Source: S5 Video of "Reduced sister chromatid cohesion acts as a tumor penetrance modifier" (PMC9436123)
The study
The authors use zebrafish and mice carrying one defective copy of esco2, a gene needed to establish cohesion between sister chromatids, and ask whether this affects cohesion, chromosome segregation and the timing of tumours.

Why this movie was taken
It is one of several example movies from live imaging of single-cell divisions in esco2 heterozygous and wild-type sibling embryos. This one is from the tail of an esco2 heterozygous (esco2 +/m) embryo at 24 hours post-fertilization, anaesthetised and embedded in agarose. Green is H2A.F/Z-EGFP (DNA); red is CaaX-mCherry (cell membrane), both from injected mRNA. Single panel, cropped around one cell, a 3D projection of a confocal z-stack (60x objective; about 40 µm deep; z-step 3 µm in the caption, 2 µm in the methods and on the frames). Stacks were taken every 2 min for two hours; no clock is printed, and the file has only about 29 distinct frames, so the time span shown is unsure. The printed width of 211.03 µm may not apply to the crop.

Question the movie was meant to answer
How does mitosis proceed in this esco2 heterozygous cell, and with what timing?

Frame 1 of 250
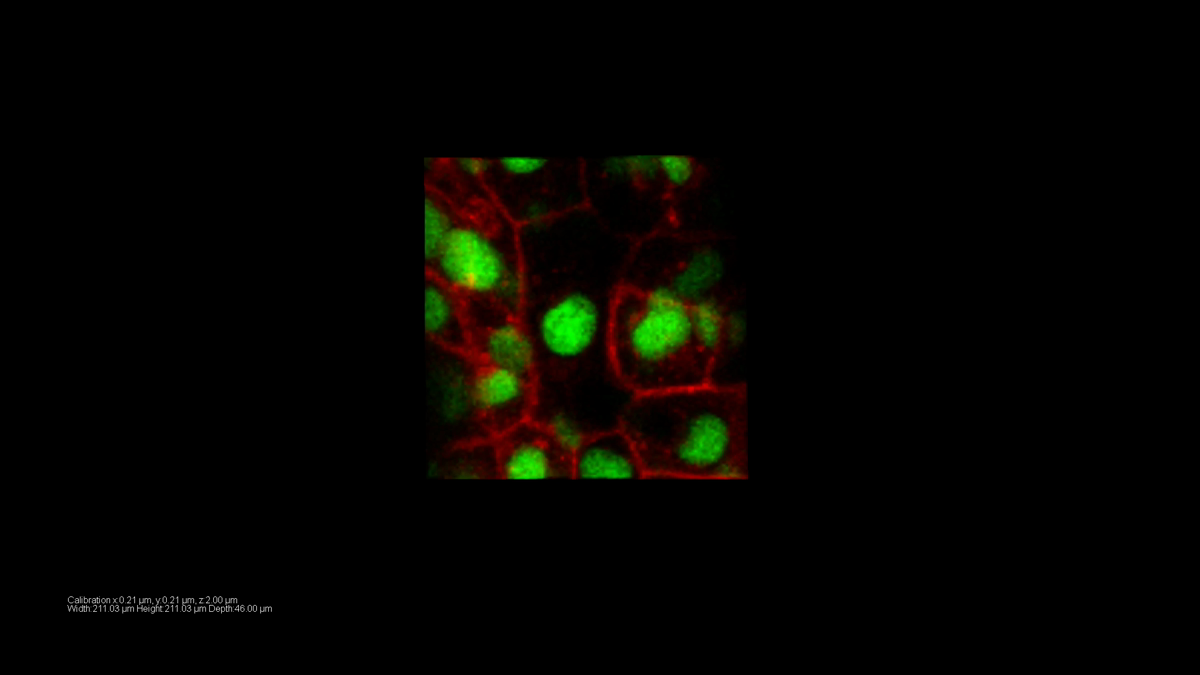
The cell at the centre is in late G2 or at the very start of prophase, with its chromatin still inside one rounded nucleus. H2A.F/Z-EGFP, a tagged histone variant, fills that nucleus in a slightly mottled pattern, so condensation may be beginning, although interphase chromatin can look similar. CaaX-mCherry, anchored in the plasma membrane by its lipid tail, outlines a broad polygonal cell, probably part of the tail's surface epithelium. Some surrounding nuclei overlap membranes or each other because the projection stacks cell layers.

The process under test began earlier, in S phase. Esco2 acetylates the cohesin subunit Smc3 as DNA replicates, locking the rings that hold sister chromatids together. That hold lets kinetochores pull against each other, so the chromosomes can align on the spindle and satisfy the checkpoint; separase then cuts cohesin and the sisters part. Complete loss of Esco2 is known to cause premature sister separation, mitotic delay and missegregation. This embryo keeps one working copy, so the question is whether half the dose is enough. The readouts to come are how long the chromosomes take to align, and whether any lag or form bridges at anaphase. No mitotic figure is visible yet, so this frame cannot show whether cohesion is normal.

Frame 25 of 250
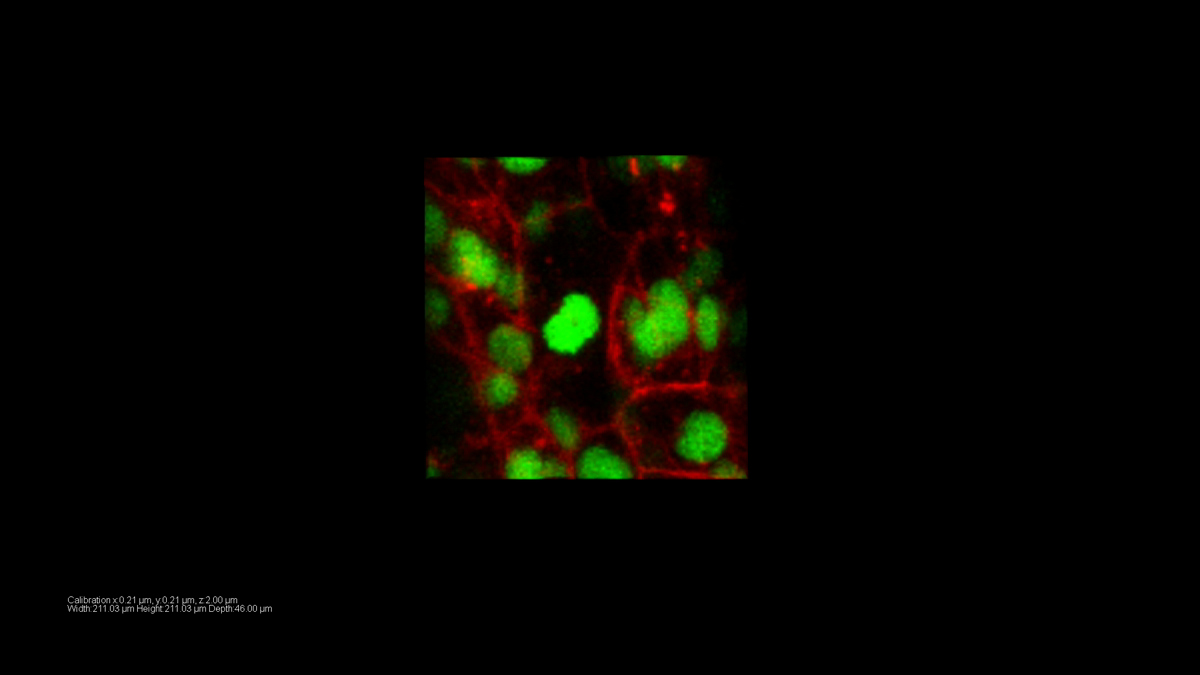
The cell has committed to mitosis and has probably just passed from prophase into prometaphase. At first its chromatin coarsened into brighter clumps inside a smooth, rounded outline, which supports the earlier hint that condensation was under way. The chromatin then drew into a denser, brighter mass with a lobed, notched edge. Neighbouring nuclei kept their diffuse interphase signal, so the change belongs to this cell.

Condensin, activated by Cdk1, is known to compact chromosomes this way, concentrating the tagged histone. The loss of the smooth boundary suggests that the nuclear envelope has broken down and that microtubules can now reach the kinetochores, though neither is labelled. The change of outline is abrupt, arriving within about one or two stacks, or a few minutes if the 2 min interval holds.

The chromosomes have not formed a clear plate. The signal is too bright and compact to resolve sister chromatids, so cohesion remains untested; the time from here to alignment and anaphase is the informative interval.

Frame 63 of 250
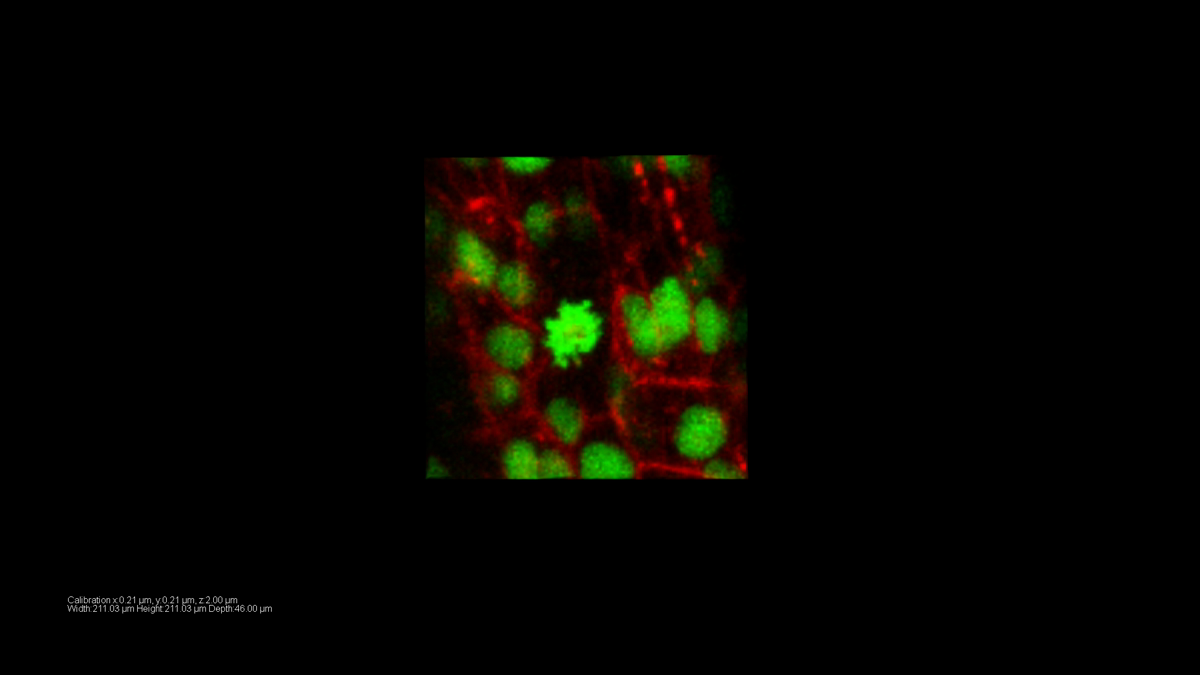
The chromosomes have now arranged themselves into a rosette, with arms pointing outward around a dimmer centre, which supports the earlier call of prometaphase. The compact mass opened into this form by the next stack and kept it, while a projecting group of arms on one side drew in and others extended elsewhere. As the rosette formed, a patch of CaaX-mCherry appeared in its centre, at more than twice the level just outside the chromosomes, where the intact nucleus had been dark.

CaaX also marks internal membranes, and in human cells endosomes cluster at spindle poles early in mitosis and later enter the spindle (PMC6163544). The patch is therefore probably membrane gathered on a spindle pole or young spindle seen nearly end-on, with chromosomes packed around it as in other prometaphase rosettes (PMC5832872). A metaphase plate viewed from a pole, or a spindle whose poles have not separated, could look similar.

No chromosome has clearly strayed and no anaphase has begun, which argues against gross scattering, but individual chromatids are unresolved. The checkpoint is probably still restraining separase. About 8–10 minutes have passed since probable envelope breakdown if stacks are 2 min apart, which alone shows no delay.

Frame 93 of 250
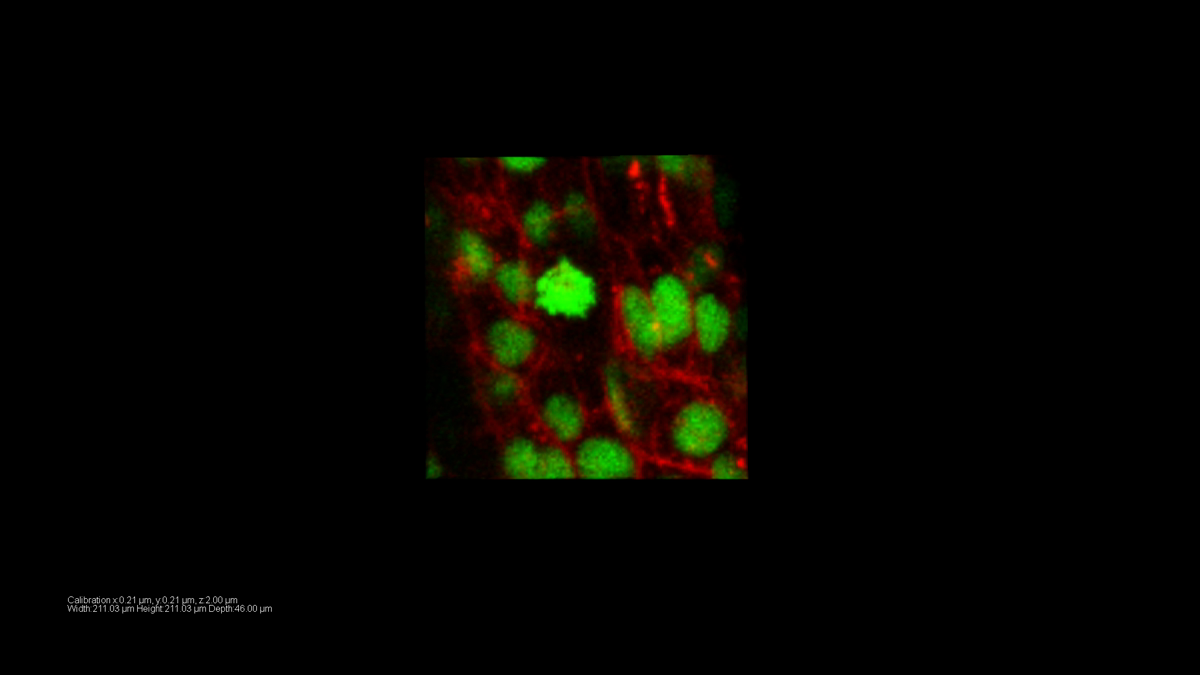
The cell is still holding its chromosomes before anaphase, and late arrivals appear to have joined the main group. For one stack, a small, dim H2A.F/Z-EGFP body lay clearly apart from the rosette on the side where arms had projected, and a smaller knob stood almost free at the opposite edge. By the next stack neither was separate.

Probably these were chromosomes still congressing, pulled in by kinetochore microtubules and CENP-E. A wild-type sibling cell from the same study also shows a brief latecomer before dividing normally, and the signal cannot distinguish a whole chromosome from a lone chromatid, so this is not evidence of cohesion loss.

The rosette then became more even in outline, its dim centre less distinct, and it shifted by about three quarters of a nuclear diameter in two stacks while neighbouring nuclei barely moved. The CaaX-mCherry patch travelled with it and now lies off-centre, toward the leading side. That fits a spindle pole pulled ahead of the chromosomes, probably by dynein acting on astral microtubules. One pointed projection remains, so alignment is uncertain. The wait since probable envelope breakdown is now about 14–16 minutes at 2 min per stack.

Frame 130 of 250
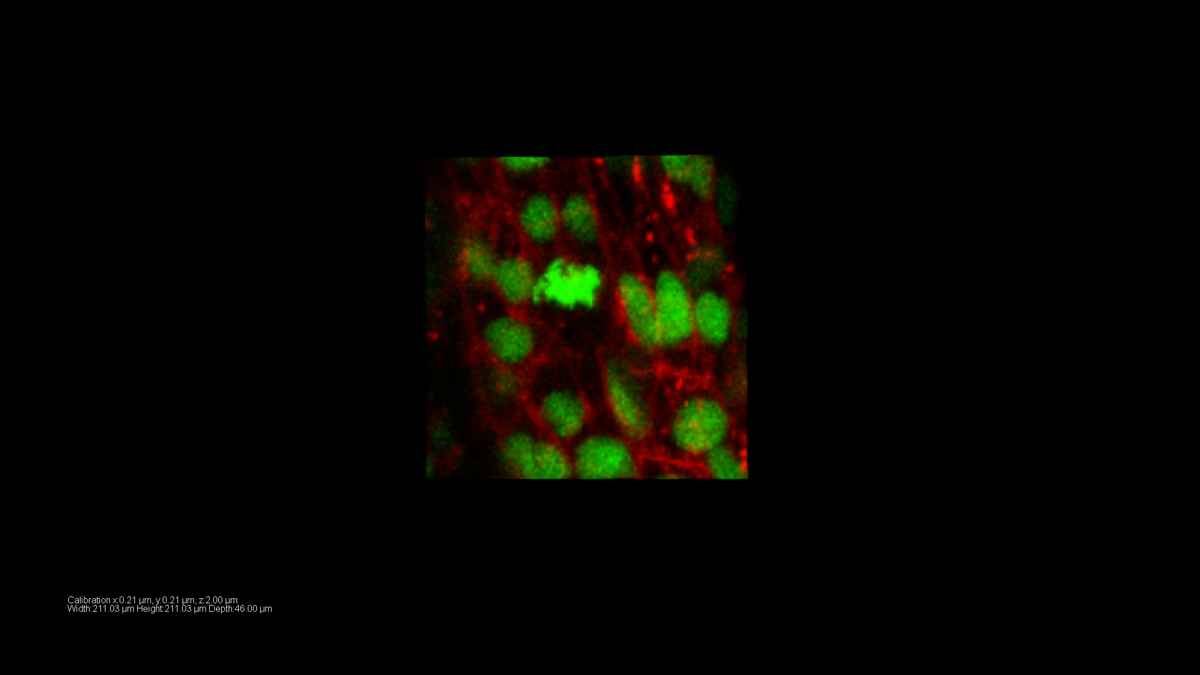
The cell is still before anaphase and still trying to gather its chromosomes, with the checkpoint probably holding separase inactive. Finger-like arms extended from the side facing the cell's open cytoplasm, then a small cluster protruded from that side, almost detached, before shrinking back toward the mass. The main group has since flattened into a broader, ragged band, with arms still projecting at one end and along its far face. The last note's suggestion that the latecomers had settled was therefore premature.

The CaaX-mCherry patch first sat at the edge of the group opposite those fingers, then faded. If it marks a spindle pole, the arms were pointing away from that pole, as chromokinesins would push them. The band is probably a metaphase plate forming, or the spindle tilting so that the plate is seen more from its edge. The renewed projections could also be chromosomes correcting faulty attachments, which Aurora B releases. Weak cohesion could destabilise attachments, but no lone chromatids can be identified.

Roughly 22–24 minutes have passed since probable envelope breakdown, if stacks are 2 min apart. A wild-type sibling cell from the study was also still before anaphase at this age, so this is not yet clearly a delay.

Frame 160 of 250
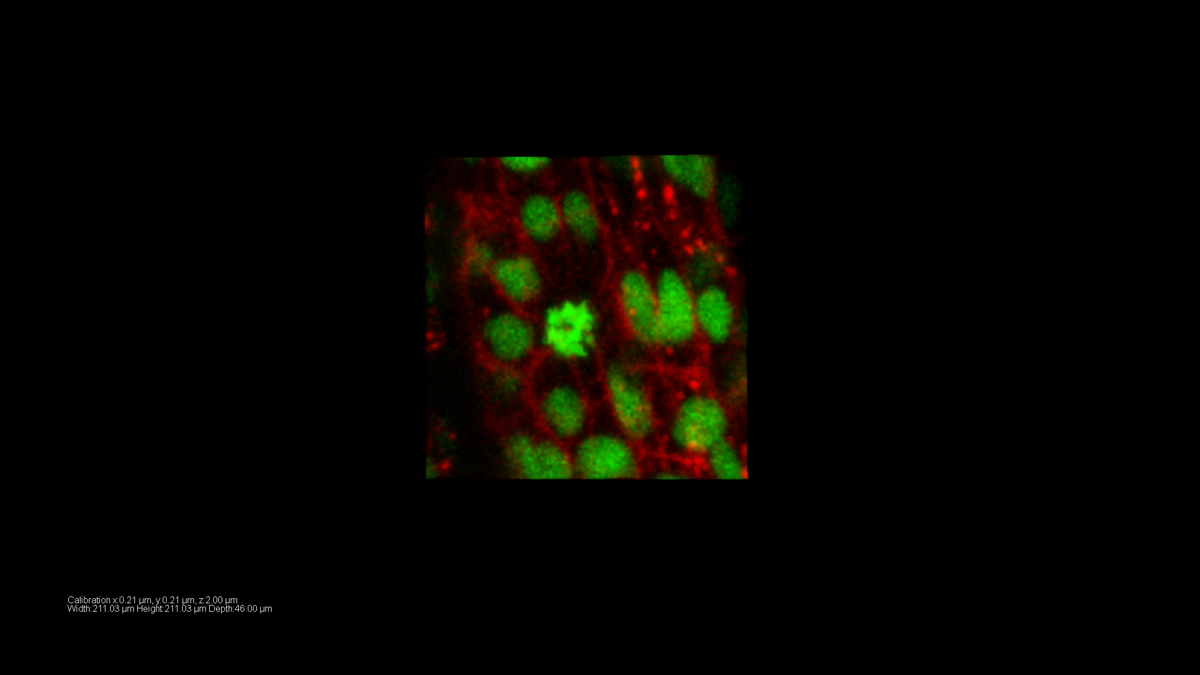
The cell is still before anaphase, and its chromosomes, probably carried by the whole spindle, have turned and moved back toward the middle of the cell. The band first swung oblique, then lengthwise, while crossing about three quarters of a nuclear diameter in two stacks, and then presented as a compact ring with a small dim centre. Neighbouring nuclei barely moved, so tissue drift does not explain it.

Cortical dynein pulling on astral microtubules is the probable motor. Turning alone is normal in some tissues: frog embryo epithelial spindles rotate throughout metaphase and stop once anaphase begins (PMC3332010). But prolonged rotation of unaligned chromatin is also known from zebrafish cells lacking Esco2 (PMC4527282). The ring is probably a plate seen from near a pole, though a prometaphase rosette would look alike; the earlier band may have been the same group seen more edge-on, so its change of shape need not mean progress or loss of alignment.

No separate chromosome is visible now, which argues against gross scattering from cohesion failure, though one lying above or below the ring would be hidden. The wait since probable envelope breakdown is now roughly 28–30 minutes at 2 min per stack, slightly longer than the roughly 26 minutes to anaphase in a wild-type sibling cell from the study.

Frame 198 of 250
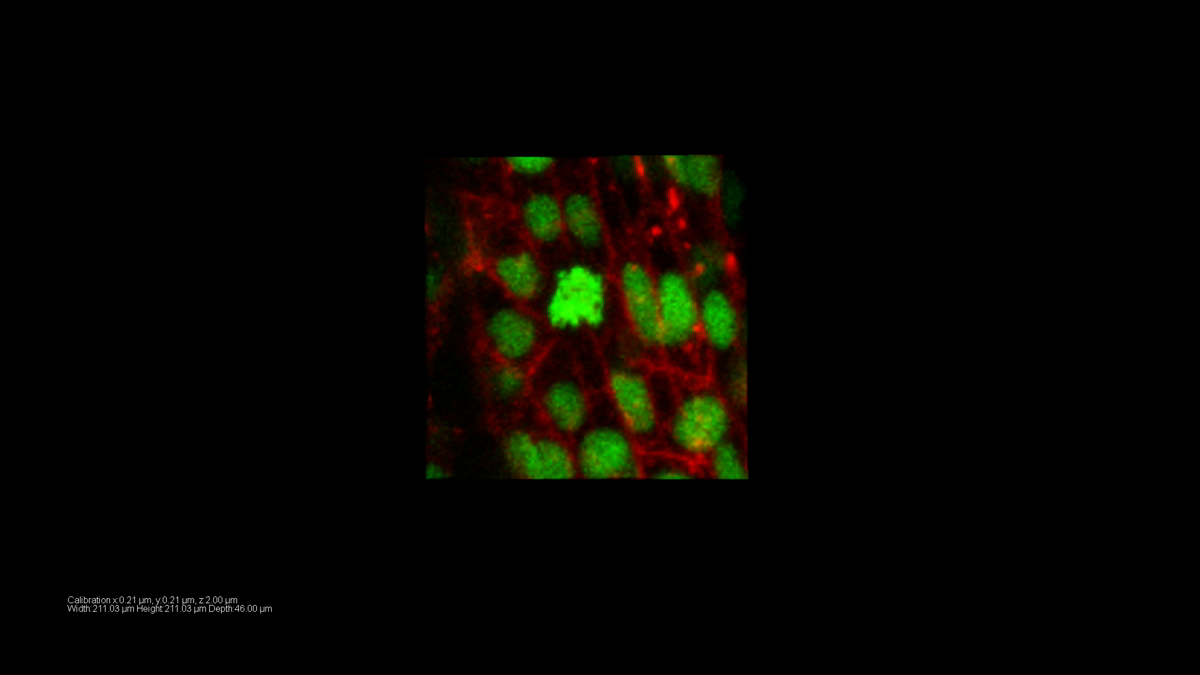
The cell still shows no clear anaphase, and at least one chromosome has again strayed from the main group, so alignment remains unstable. As the ring tilted into a thicker, notched band, an arm extended from one side. By the next stack or two it had become a small, nearly detached H2A.F/Z-EGFP body beside an oblique band. The ring's tidy outline in the last note therefore did not show that congression was complete.

Within one stack, the chromosomes then moved by about 0.6 of a nuclear diameter into the open cytoplasm and spread into a broad, ragged-edged sheet with a filled centre, probably a plate turned toward us by another spindle rotation. In a wild-type sibling cell from the study, the largest one-stack shift before anaphase was about a third of a nuclear diameter. The stray body may have rejoined the sheet or be hidden by the projection, as could two newly separated sets seen end-on.

Repeated excursions fit error correction, or attachments weakened by poor cohesion; sister chromatids remain unresolved. The wait since probable envelope breakdown is now roughly 36–38 minutes at 2 min per stack, beyond the roughly 26 minutes that the wild-type cell took to reach anaphase.

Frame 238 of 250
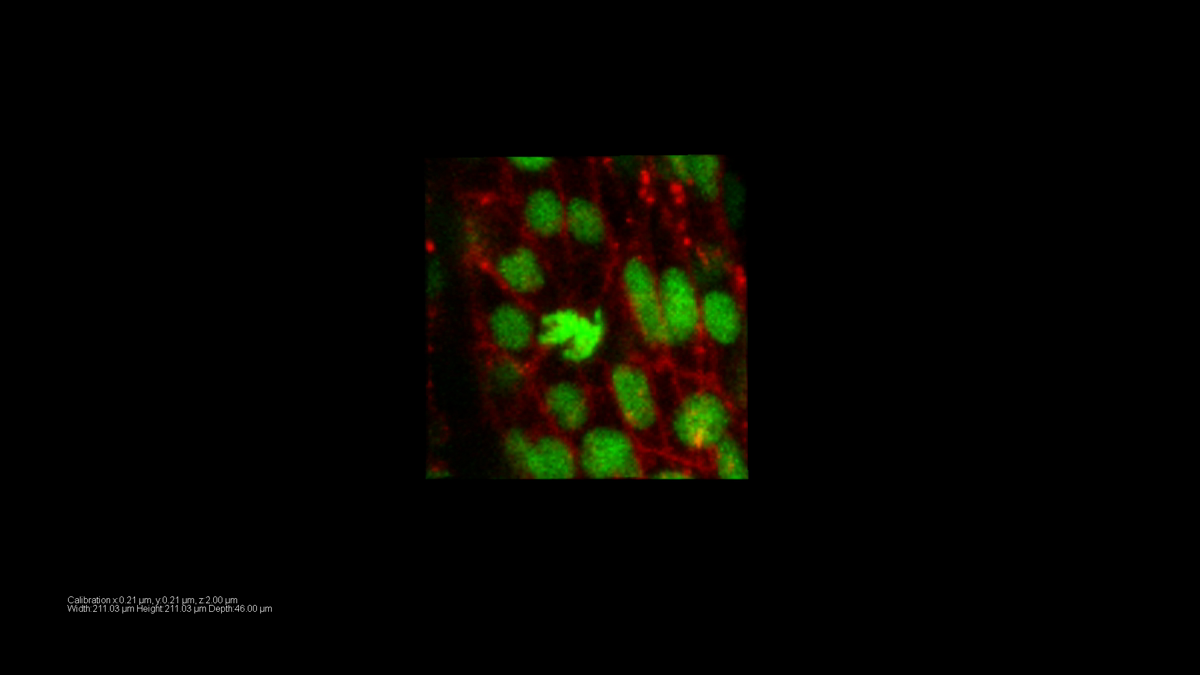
The cell remains in mitosis without two clearly separated chromosome sets, and its chromosomes have again lost a compact arrangement. They first moved farther toward one side of the cell, trailing arms behind, then came back by about three quarters of a nuclear diameter over two stacks and formed an oval ring with a dim centre, then a rounder one. The return of a single ring weakens my earlier suggestion that the broad sheet hid newly separated sets. The shuttling again fits dynein-driven spindle movement, as neighbouring nuclei stayed in place.

The ring has now given way to a ragged, curved mass, with arms splayed on one side and one projecting opposite. This could be a tilted plate, renewed misalignment or the first moments of anaphase. In human cells, a metaphase held for long can end in chromosome scattering as some sisters lose cohesion under spindle pulling (PMC3149067), which reduced Esco2 might hasten, but chromatids remain unresolved.

The wait since probable envelope breakdown is roughly 44–46 minutes at 2 min per stack. In earlier work, wild-type zebrafish tail cells took 21 minutes on average to pass from envelope breakdown to re-formed daughter nuclei (PMC4527282), so prolonged checkpoint activity now looks likely.

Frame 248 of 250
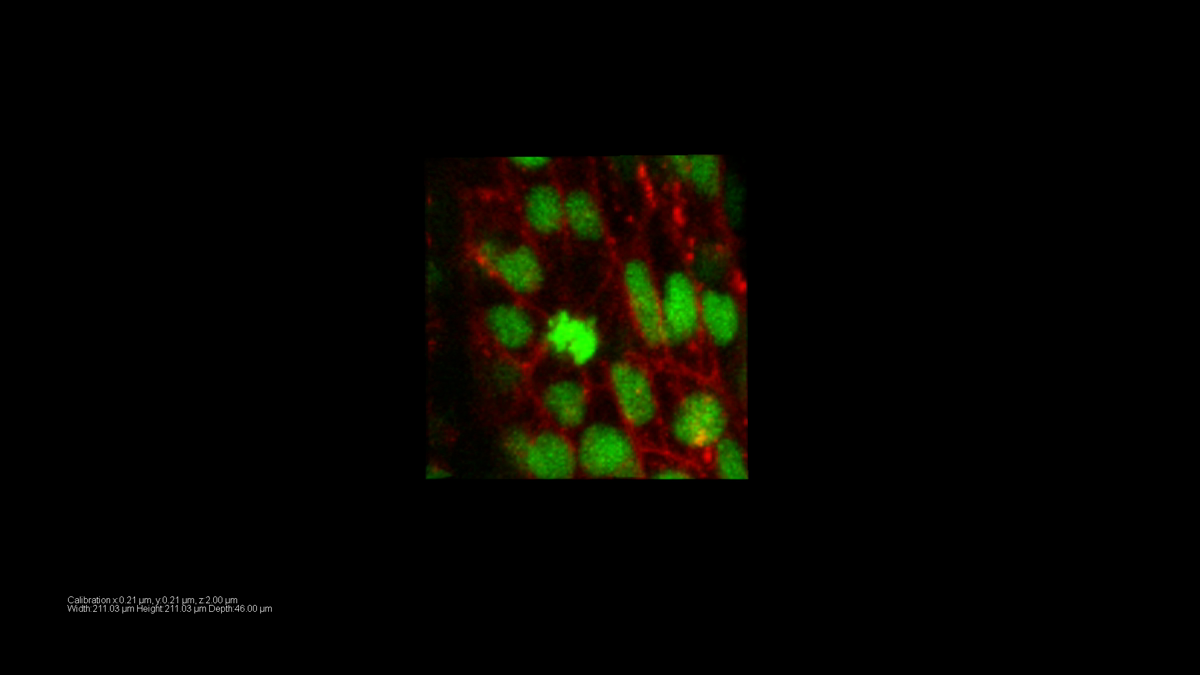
The cell ends the movie still in mitosis, having drawn its chromosomes back into one compact mass instead of separating them. The arms that splayed from one side have pulled in within one stack, leaving a dense, notched group with short knobs. This makes the last note's suggestion of early anaphase unlikely: no second chromosome set has moved away, and CaaX-mCherry shows no clear cleavage furrow.

Kinetochore microtubules have probably regathered the arms, although a tilt of the spindle could foreshorten them. The checkpoint is probably still active, keeping separase from cutting cohesin.

The cell has waited at least roughly 46–48 minutes since probable envelope breakdown, if stacks are 2 min apart. In a wild-type sibling cell from the study, separating sets appear about 13 stacks after the nucleus loses its smooth outline; this cell has passed 23 without them. Its straying and turning resemble a milder form of the scattered, rotating chromosomes of cells with no Esco2, which average 80 minutes in mitosis (PMC4527282). Weak cohesion is therefore a plausible cause, but imaging stress or another spindle fault could also act. Sister chromatids were never resolved and anaphase was never reached, so this cell suggests a prolonged mitosis without showing missegregation.

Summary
In a normal division, Esco2-stabilised cohesin lets sister kinetochores pull against each other, so the chromosomes align, the checkpoint is satisfied and separase frees the sisters. Here one tail cell of an esco2 heterozygote entered mitosis but did not visibly finish. Its H2A.F/Z-EGFP-marked chromatin lay in a rounded nucleus at frame 1, then condensed and lost its smooth outline by frame 25, probably at nuclear envelope breakdown (about 4–6 min, if stacks are 2 min apart). By frame 63 (about 14 min) the chromosomes formed a rosette around a patch of CaaX-mCherry membrane, probably gathered at the spindle. They then switched between rosettes, ragged bands and broad sheets, with arms or small bodies straying and apparently rejoining around frames 73, 113 and 188. The whole group also shifted and turned within the cell, probably carried by the spindle. At frame 248 (about 52 min) it was still a single compact, notched mass. The spindle, kinetochores and checkpoint proteins were unlabelled, so their roles are inferred.

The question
The movie answers partly. The cell passes from condensation (frames 1–25) into a prometaphase-like state (frame 63), then spends the remainder without stable alignment (frames 93–248). No anaphase or cleavage furrow is seen, so roughly 46–48 min (23 stacks) since probable envelope breakdown is a minimum and depends on the uncertain 2 min interval. A wild-type sibling cell from the study showed separating chromosomes about 13 stacks after losing its nuclear outline, and earlier work gives 21 min on average from breakdown to re-formed nuclei (PMC4527282), so this mitosis looks prolonged. Two other heterozygous cells from the study reached anaphase after about 8–10 stacks, so the delay is not shared by every cell of this genotype. Missegregation is not shown, because segregation was not reached. Sister chromatids are unresolved, so cohesion loss as the cause remains untested.

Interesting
First, the chromosome group repeatedly travels about three quarters of a nuclear diameter in two stacks while neighbouring nuclei stay nearly still. Its largest one-stack shift is about 0.6 of a nuclear diameter, against about a third in the wild-type cell. Unbalanced dynein pulling at the cortex could cause this, or a spindle unable to settle; chromatin also rotates for long periods in cells without Esco2 (PMC4527282). The movement is clear; the mechanism is a guess. Label microtubules and centrosomes, inhibit dynein, and compare siblings.

Second, ordered-looking rings and sheets are followed by renewed straying. Alignment may be gained and lost through error correction or cohesion fatigue, though tilting in the projection could mimic some changes: the chromosomes' projected area rises by about two thirds within one stack (frames 188–198). My confidence is moderate. Label kinetochores, measure sister spacing in 3D, and restore Esco2 by mRNA injection.

Third, CaaX-mCherry gathers inside the rosette after probable envelope breakdown (frames 35–93), then moves off-centre and fades by frame 130. It may be membrane clustered on one spindle pole, reporting the spindle's position and tilt. A single central patch could also mean poles that have not separated, since monopolar spindles too carry chromosomes in a ring (PMC5832872). The patch is clear; its identity is a guess. Label endosomes and centrosomes together, and count the poles in the raw stacks.

